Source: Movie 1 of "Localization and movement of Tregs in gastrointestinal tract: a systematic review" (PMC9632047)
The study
A review of how regulatory T cells (Tregs, a T-cell population that restrains immune responses) arise and are positioned in the gut, illustrated with the authors' own intravital imaging in mice.

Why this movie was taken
It illustrates following Tregs within living gut tissue, in small intestine and colon. The reporter mice described are Foxp3-eGFP-creERT2; Rosa26-tdTomato: tamoxifen switches on tdTomato in Foxp3-expressing cells, and the authors describe imaging 24 h later. The opening title card reads "small intestine" and labels iFoxp3Tomato (red, Tregs) and DAPI (blue, a DNA stain). The caption also names colon, so a later part is presumably colon; which tissue the final frame shows is not labelled in it. Title cards are not data. The final frame is a single panel with a 20 µm scale bar and a clock at 0:09:55.343 (about 10 min); the clock may restart between parts. Frame interval, depth and any treatment are not stated for this movie.

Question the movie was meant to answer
Do Tregs move within small intestine and colon, and if so how, and does this differ between the two tissues?

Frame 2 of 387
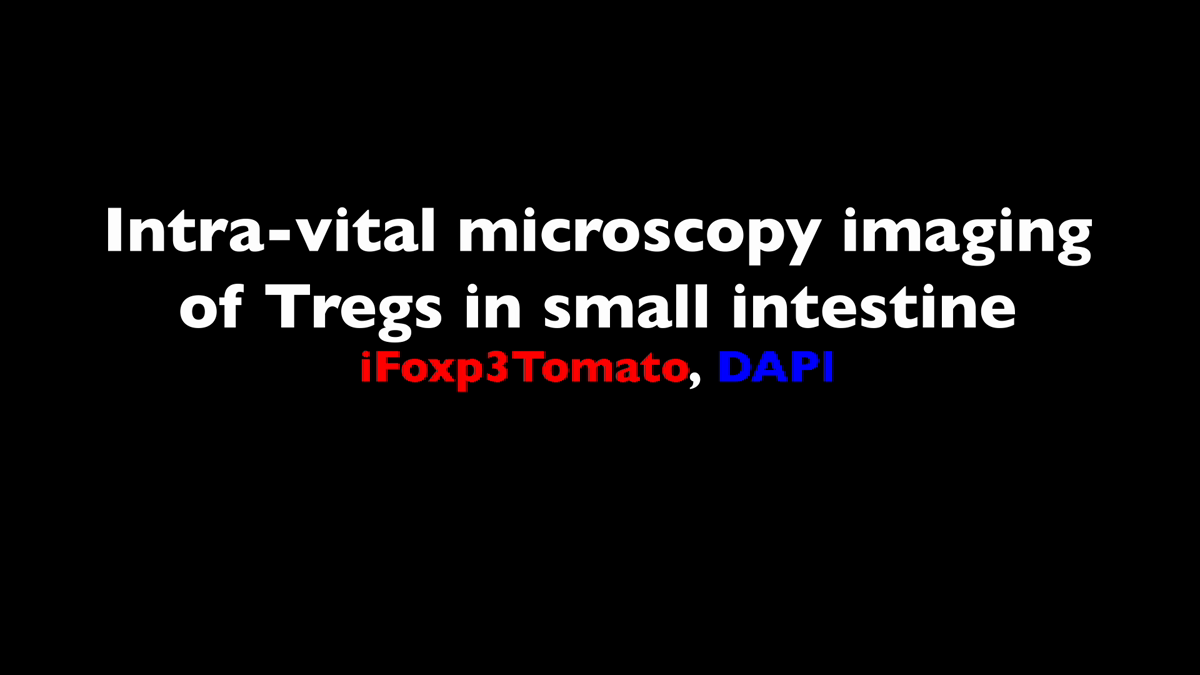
Regulatory T cells in the small intestine live mainly in the lamina propria, the connective tissue core beneath a single-layered epithelium that faces food antigens and microbes. Their transcription factor Foxp3 maintains a suppressive programme. From other work, they restrain effector T cells and antigen-presenting cells through IL-10, CTLA-4 and consumption of IL-2; some arise in the thymus, others are induced from naive T cells by gut antigens. Because much of this control is local or contact-dependent, how far a Treg travels, and how long it pauses beside a partner, should shape which cells it can restrain. T cells generally crawl by actin-driven protrusion and rear contraction, steered by chemokines, adhesion and tissue structure.

In these mice, tamoxifen lets Cre enter the nucleus of Foxp3-expressing cells and permanently switch on tdTomato, so the label records Foxp3 expression around the time of induction and would persist even if a cell later lost Foxp3. DAPI marks nuclei, giving the tissue's layout. The experiment asks whether labelled Tregs patrol or stay put, and whether small intestine and colon differ.

This opening frame is only a title card naming the small intestine, so it shows no cells, and the Tregs' starting positions, shapes and motility remain unknown.

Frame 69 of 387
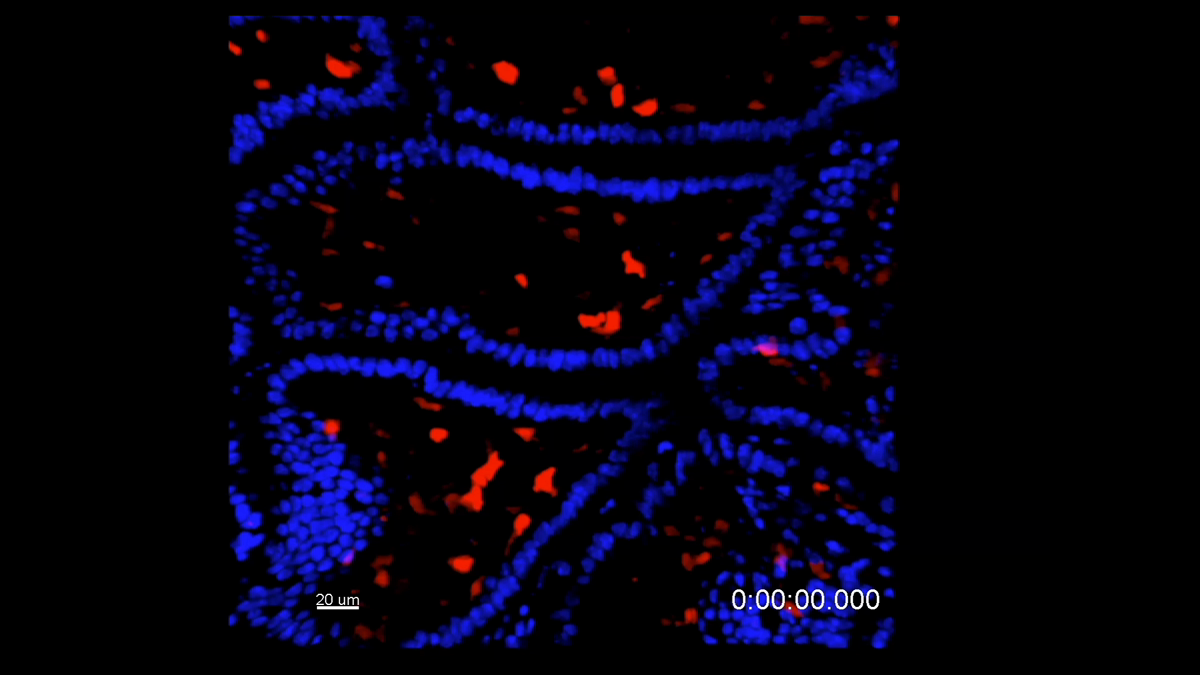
The Tregs are already distributed through the lamina propria of neighbouring villi, where they could meet antigen-presenting cells and effector T cells just beneath the absorptive epithelium. DAPI-marked epithelial nuclei form single rows around each villus, and most tdTomato-positive cells lie inside these borders. A few overlap the nuclear rows, but one optical plane cannot tell whether they have entered the epithelium. The villus cores look almost empty of nuclei, although lamina propria is normally crowded with cells; DAPI probably labelled the epithelium preferentially, so most of the Tregs' potential partners are unseen.

Tregs vary from compact to elongated, and one in the lower villus trails a thin process, perhaps a crawling cell's uropod. The longer bodies, about 25 µm, may be touching cells rather than single stretched ones. Dimmer objects could be out-of-focus or weakly labelled Tregs, or autofluorescent phagocytes. The clock reads zero, so this is the starting arrangement; shape alone does not establish migration.

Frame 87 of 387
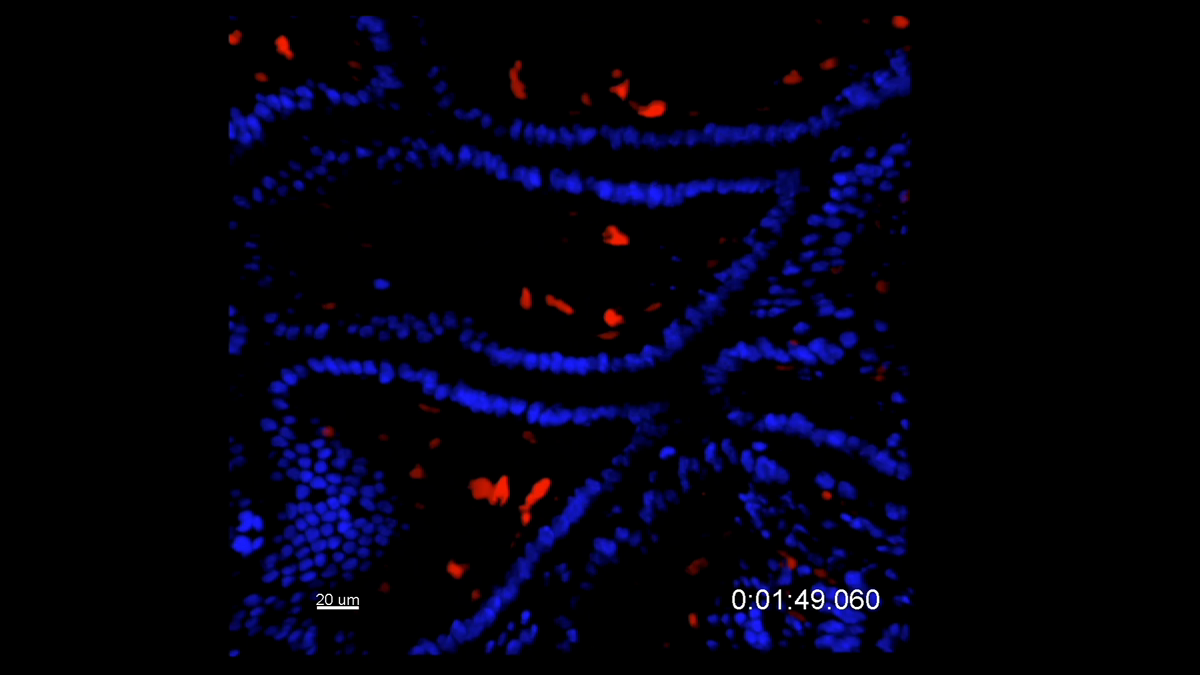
Within two minutes, some villus Tregs crawl while others probe in place, so they are not uniformly parked. In the middle villus, the broad body near the lower epithelium separates into two cells, supporting the earlier suspicion of touching neighbours. One leaves by about 15 µm, roughly 8 µm/min, and another Treg above it lengthens early, shifts a similar distance, then slows. The epithelial rows move much less, so tissue drift cannot explain these paths. The lengthening and shortening fit actin-driven protrusion followed by rear contraction.

In the lower villus, the largest cluster reshapes into adjoining lobes with little net travel, while two nearby Tregs come to touch or overlap in the image. They may be sampling the same niche, but unlabelled partners remain invisible.

Many dim tdTomato objects fade in the last few seconds, including the one over an epithelial row. DAPI drops in the same instant over most of the field while the rows keep their arrangement, so this is a loss of detected signal and says nothing about Tregs leaving.

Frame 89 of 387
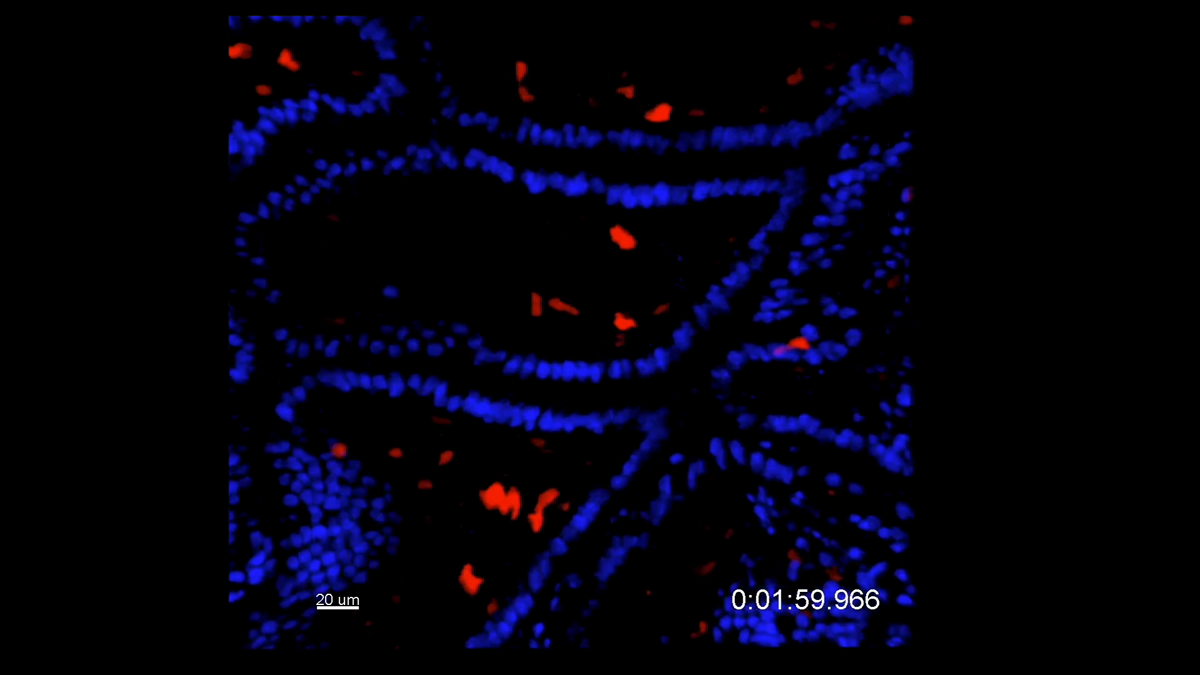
The gut wall itself is moving more than the Tregs here. In a single step of about 5 s, the large cluster in the lower villus, its neighbouring Tregs and the adjacent epithelial rows shift together by roughly 5-8 µm, while the upper villi shift about 3 µm. A T cell would need more than 50 µm/min to cover that, far above the earlier estimate of 8 µm/min, so the cells are being carried. Smooth-muscle contraction or breathing is the likely cause. Relative to their surroundings the Tregs barely crawl, and the cluster and the neighbouring pair keep their contacts.

The dim Tregs of the lower villus reappear in their old places, then fade again 5 s later, each time together with DAPI over most of the field. They were therefore still there, and only detection changed. The epithelial patch does rearrange too fast for cell movement, so the wall probably also shifts in depth. A tdTomato object over a neighbouring villus's epithelial row brightens while the rest of the field dims, so it probably came into focus rather than invaded. Earlier speeds should be read relative to local tissue.

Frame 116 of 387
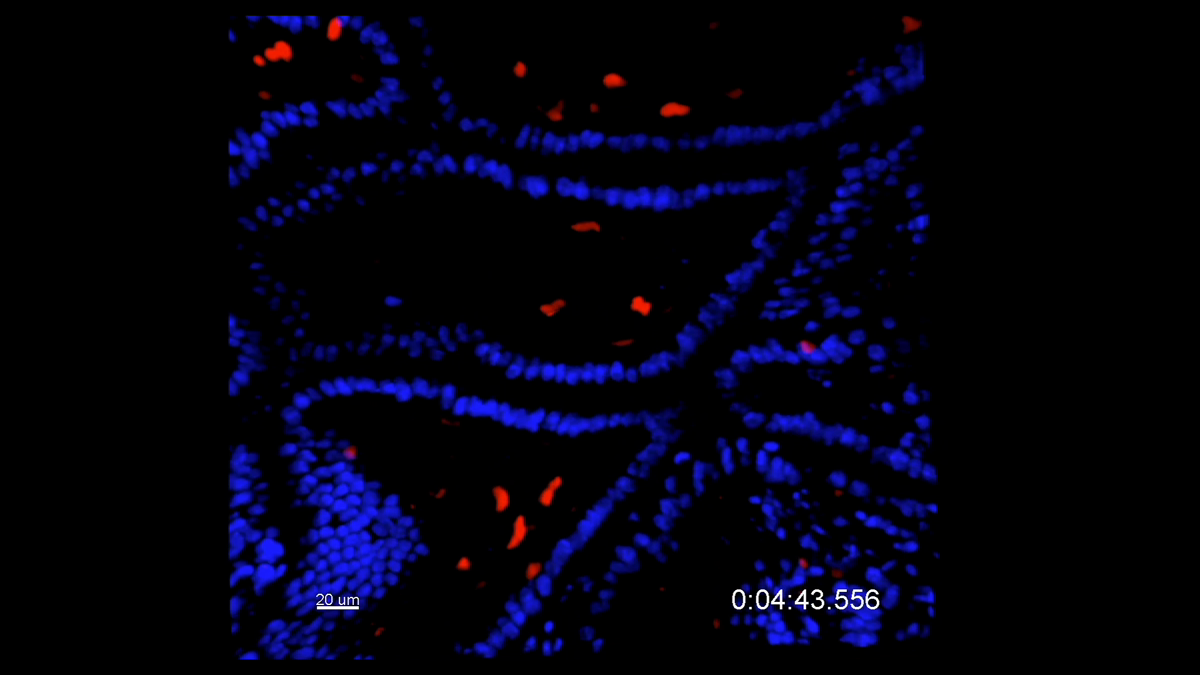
The Tregs' contacts with one another are now coming apart, so they last minutes rather than being fixed. In the lower villus, the cluster opens into a horseshoe within a minute, then resolves into two elongated cells joined by a narrow bridge, and by 4:43 a gap separates them. The lower cell ends about 15 µm from the original cluster. This fits crawling neighbours disengaging better than division, since the cluster was already large and multilobed. In the middle villus, two smaller Tregs meet for roughly a minute before only one remains visible; the other may have left focus.

Another Treg there stretches out and travels steadily about 18 µm toward the villus's rounded end, around 7 µm/min, while nearby epithelium drifts slightly the opposite way, so it is truly crawling. Its neighbour heads elsewhere, giving no sign of a shared direction; local searching is a reasonable guess.

One Treg stays over a neighbouring villus's epithelial row throughout, suggesting sustained closeness to epithelium, though entry remains unproven.

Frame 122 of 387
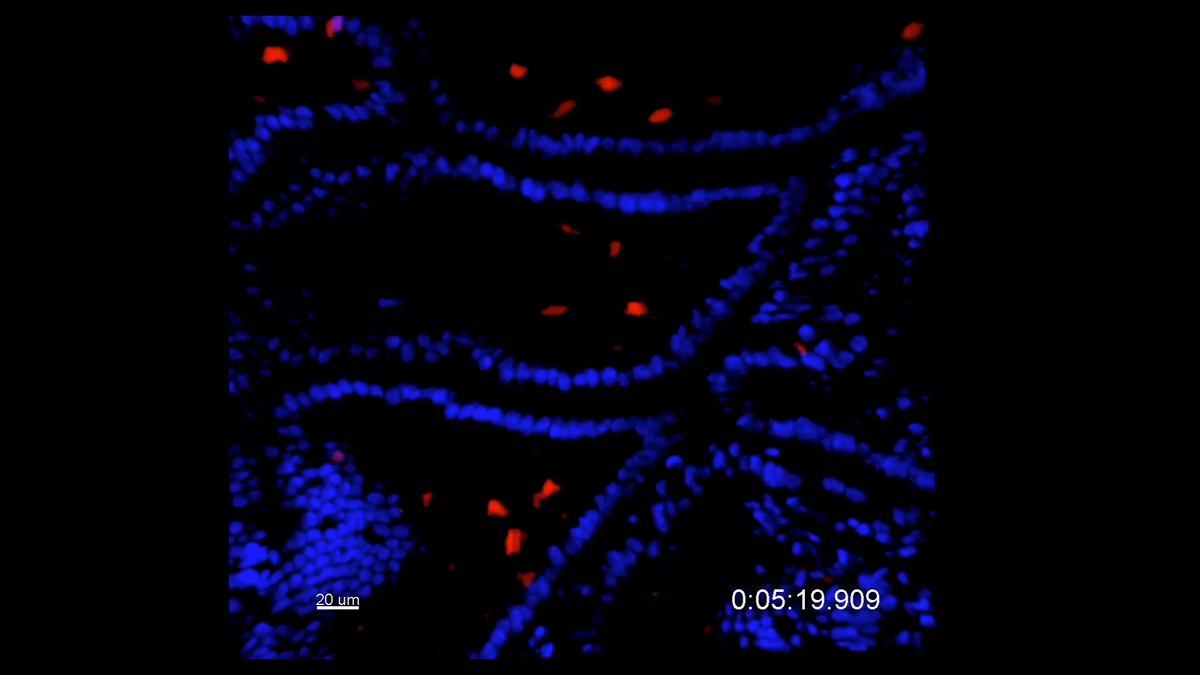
Over these 36 s the lower-villus Tregs mostly change shape instead of travelling, consistent with pauses between crawling bouts. The two cells that came apart stay separate as they shorten and broaden, and the elongated neighbour contracts toward a compact body with a short tail. All three shift only about 2-5 µm, much as the nearby epithelium does, so the tissue is probably carrying them. Compaction without net progress fits retraction and repolarisation of the actin cortex, perhaps while they sample unseen partners, though tilting through the focal plane could contribute.

Other Tregs are moving. The middle-villus cell already heading for the rounded end carries on: its front gains about 3 µm on the tissue and its centre about 7 µm as the rear shortens, while it thins and dims, perhaps partly leaving the plane. In the upper villus one Treg gains about 4 µm on its epithelium, and near the middle villus's upper border a dim cell appears and moves inward several micrometres.

The Treg over the lower villus's patch of epithelial nuclei fades and returns within seconds while drifting with them. That flicker is focal, so the cell is probably staying close to the epithelium, not repeatedly entering it.

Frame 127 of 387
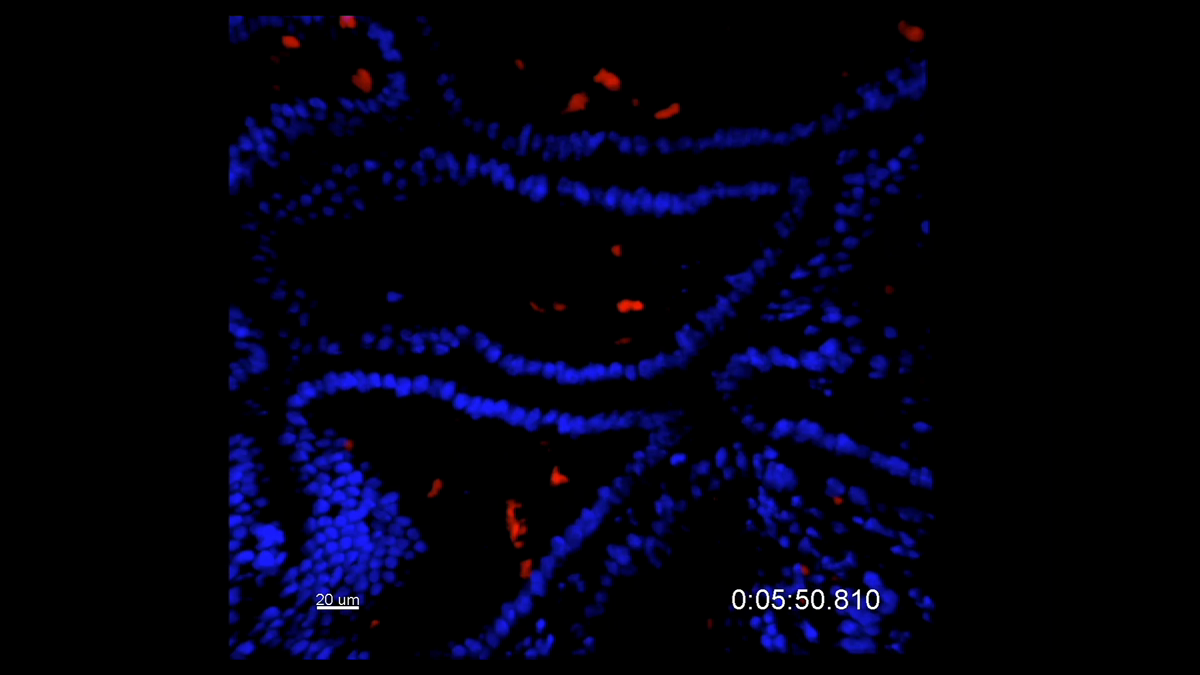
The two Tregs that had come apart in the lower villus now meet again, so contacts between these cells look reversible within about two minutes of parting. They stand apart at 5:20, nearly touch by 5:33, and from 5:45 form a narrow, knobbly chain about 20-24 µm long. The nearby Treg and the epithelial patch drift together by about 7 µm, but the upper partner does not follow that drift, so relative to its surroundings it closes in on the lower one. This fits local wandering that keeps neighbours in the same small niche, perhaps around a shared unlabelled partner, although one optical plane cannot prove membrane contact.

The Treg nearer the epithelium loses its tail, consistent with rear retraction or the tail leaving focus. In the middle villus, one Treg stretches into two lobes with little travel.

Elsewhere, some Tregs fade while others brighten within the same villus, as expected from a depth shift. The Treg over the neighbouring villus's epithelial row flickers, then disappears, so its continued residence there is no longer traceable.

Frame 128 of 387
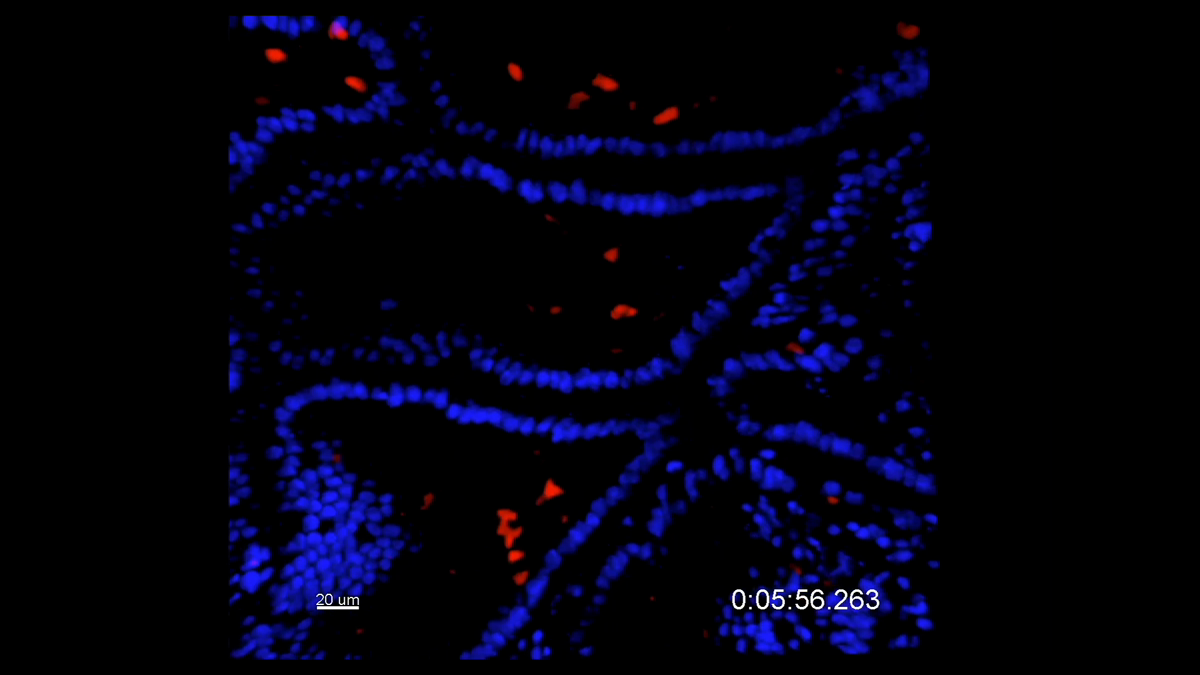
The gut wall carries the Tregs again here, as it did earlier, because almost everything moves together in 5.5 s. In the lower villus, the Tregs and epithelial rows shift the same way by roughly 3-6 µm and the patch of epithelial nuclei by about 9 µm, undoing most of the drift of the previous half minute. The middle villus's Tregs move several micrometres with the epithelium beside them, while the upper rows move only about 2 µm. A crawling T cell would need to exceed 40 µm/min, so peristalsis or breathing is the likely cause.

The wall also moves in depth: epithelial nuclei rearrange, and one dim Treg in the top villus brightens sharply. The lower villus's chain now appears as a hooked upper body above two separate rounded ones, but this could be a new slice through the same cells, so it shows neither separation nor division. The nearby Treg regains a short tail, making loss of focus likelier than the rear retraction suggested earlier. A faint tdTomato object is again visible over the neighbouring villus's epithelial row, possibly the Treg just lost.

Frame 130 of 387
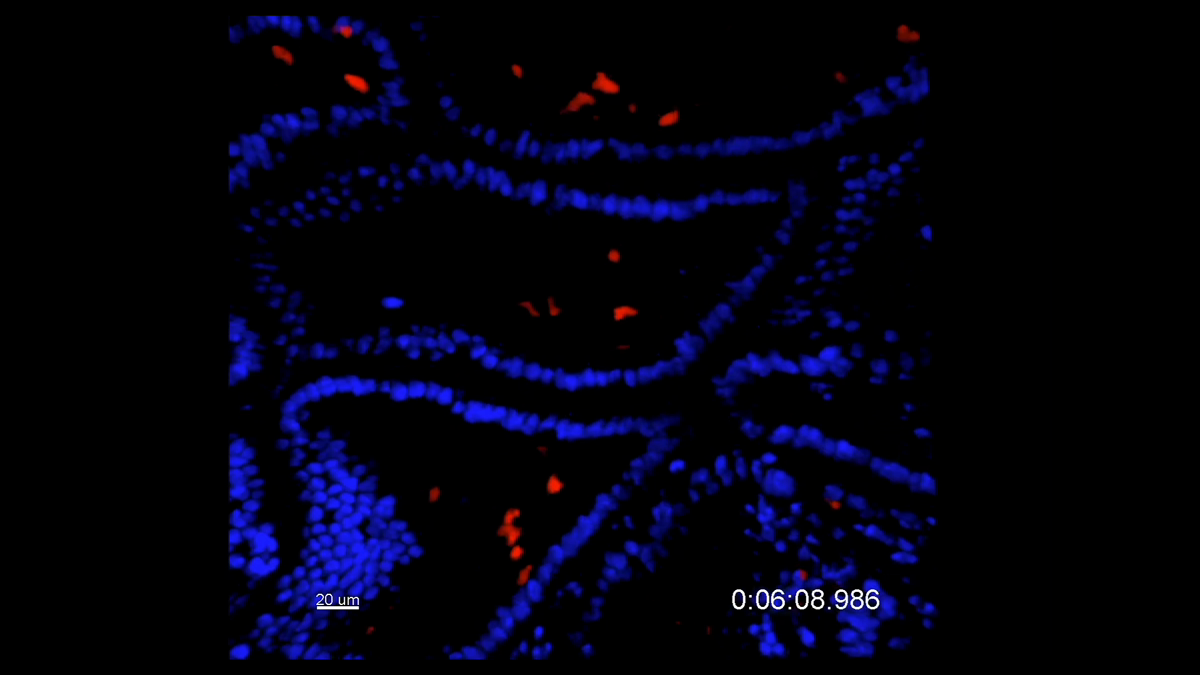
The Tregs make little headway of their own over these 13 s, while the gut wall keeps sliding through the imaging plane. In the lower villus, the Tregs shift only about 1-3 µm and the epithelial row above them rises by about 3 µm, so passive carriage could account for most of it. The hooked Treg narrows into a lobed body, still in line with the two smaller ones. Because this arrangement persists through the tissue movement, the cells probably remain close neighbours, though contact is unresolved.

Depth changes explain most of the rest. The patch of epithelial nuclei spreads and rearranges as the plane grazes more of the epithelium, and the faint Treg over it brightens, then vanishes. The compact Treg loses its tail again, as expected for a process slipping out of focus. In the middle villus, two dim spots become thin, elongated shapes within about 5 s, probably parts of Tregs entering the plane. An isolated nucleus brightens in the same core, so DAPI does reach at least some cells beneath the epithelium.

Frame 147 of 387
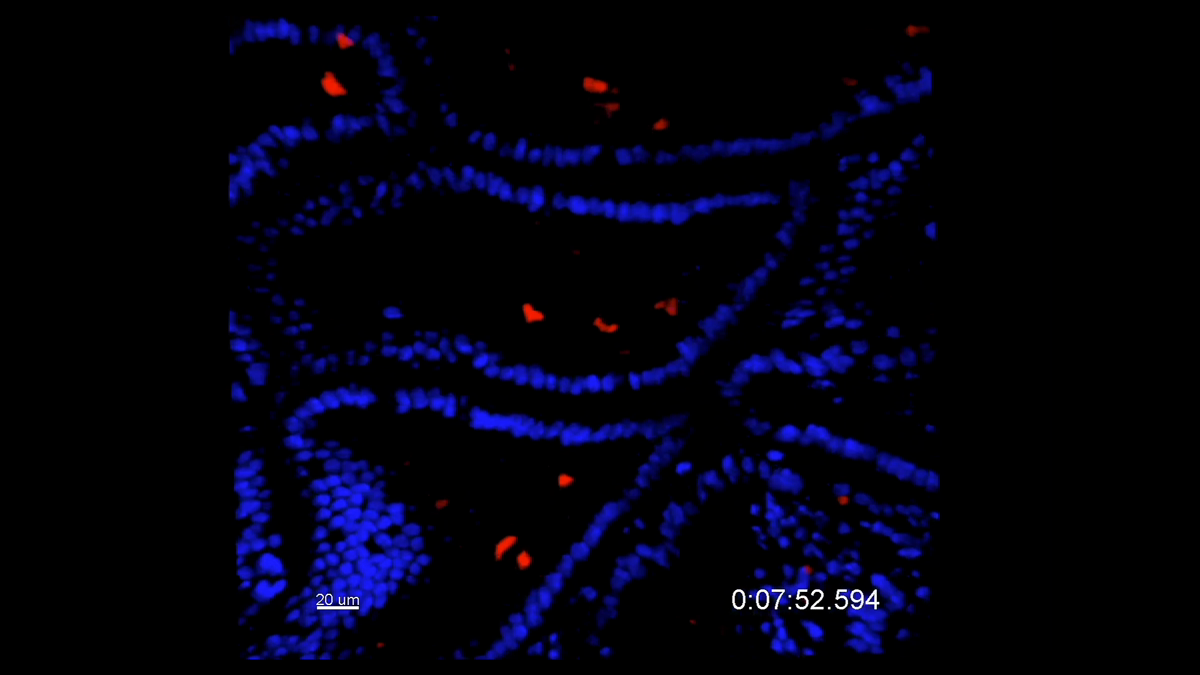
Individual Tregs are crawling again, while others hold their ground in the same villi. In the middle villus one elongated Treg travels about 11 µm in 104 s toward the villus interior, and in the top-left villus another withdraws by a similar distance from the rounded end. Local epithelium drifts only 2-5 µm in a different direction, so both are truly crawling, near 6-8 µm/min. In the adjoining villus one Treg slides about 9 µm beneath its neighbour in the first minute, touching it in the image for only seconds, then dims while still alongside, so it may have left the plane instead of passing on.

In the lower villus, the Tregs' renewed contact does not last. The upper partner separates at 6:27, touches again briefly, and stands clear of the middle cell from 7:16; it then shrinks and vanishes, probably by leaving focus. The middle cell becomes a curved body beside the rounded one. Their compact neighbour stretches to about 15 µm by 7:16, then draws in its trailing end, gaining roughly 4 µm. This fits one protrusion-contraction cycle, though a depth shift may exaggerate it.

The Treg over the epithelial patch brightens alongside other dim objects at 7:16, then vanishes, again favouring focal change over departure.

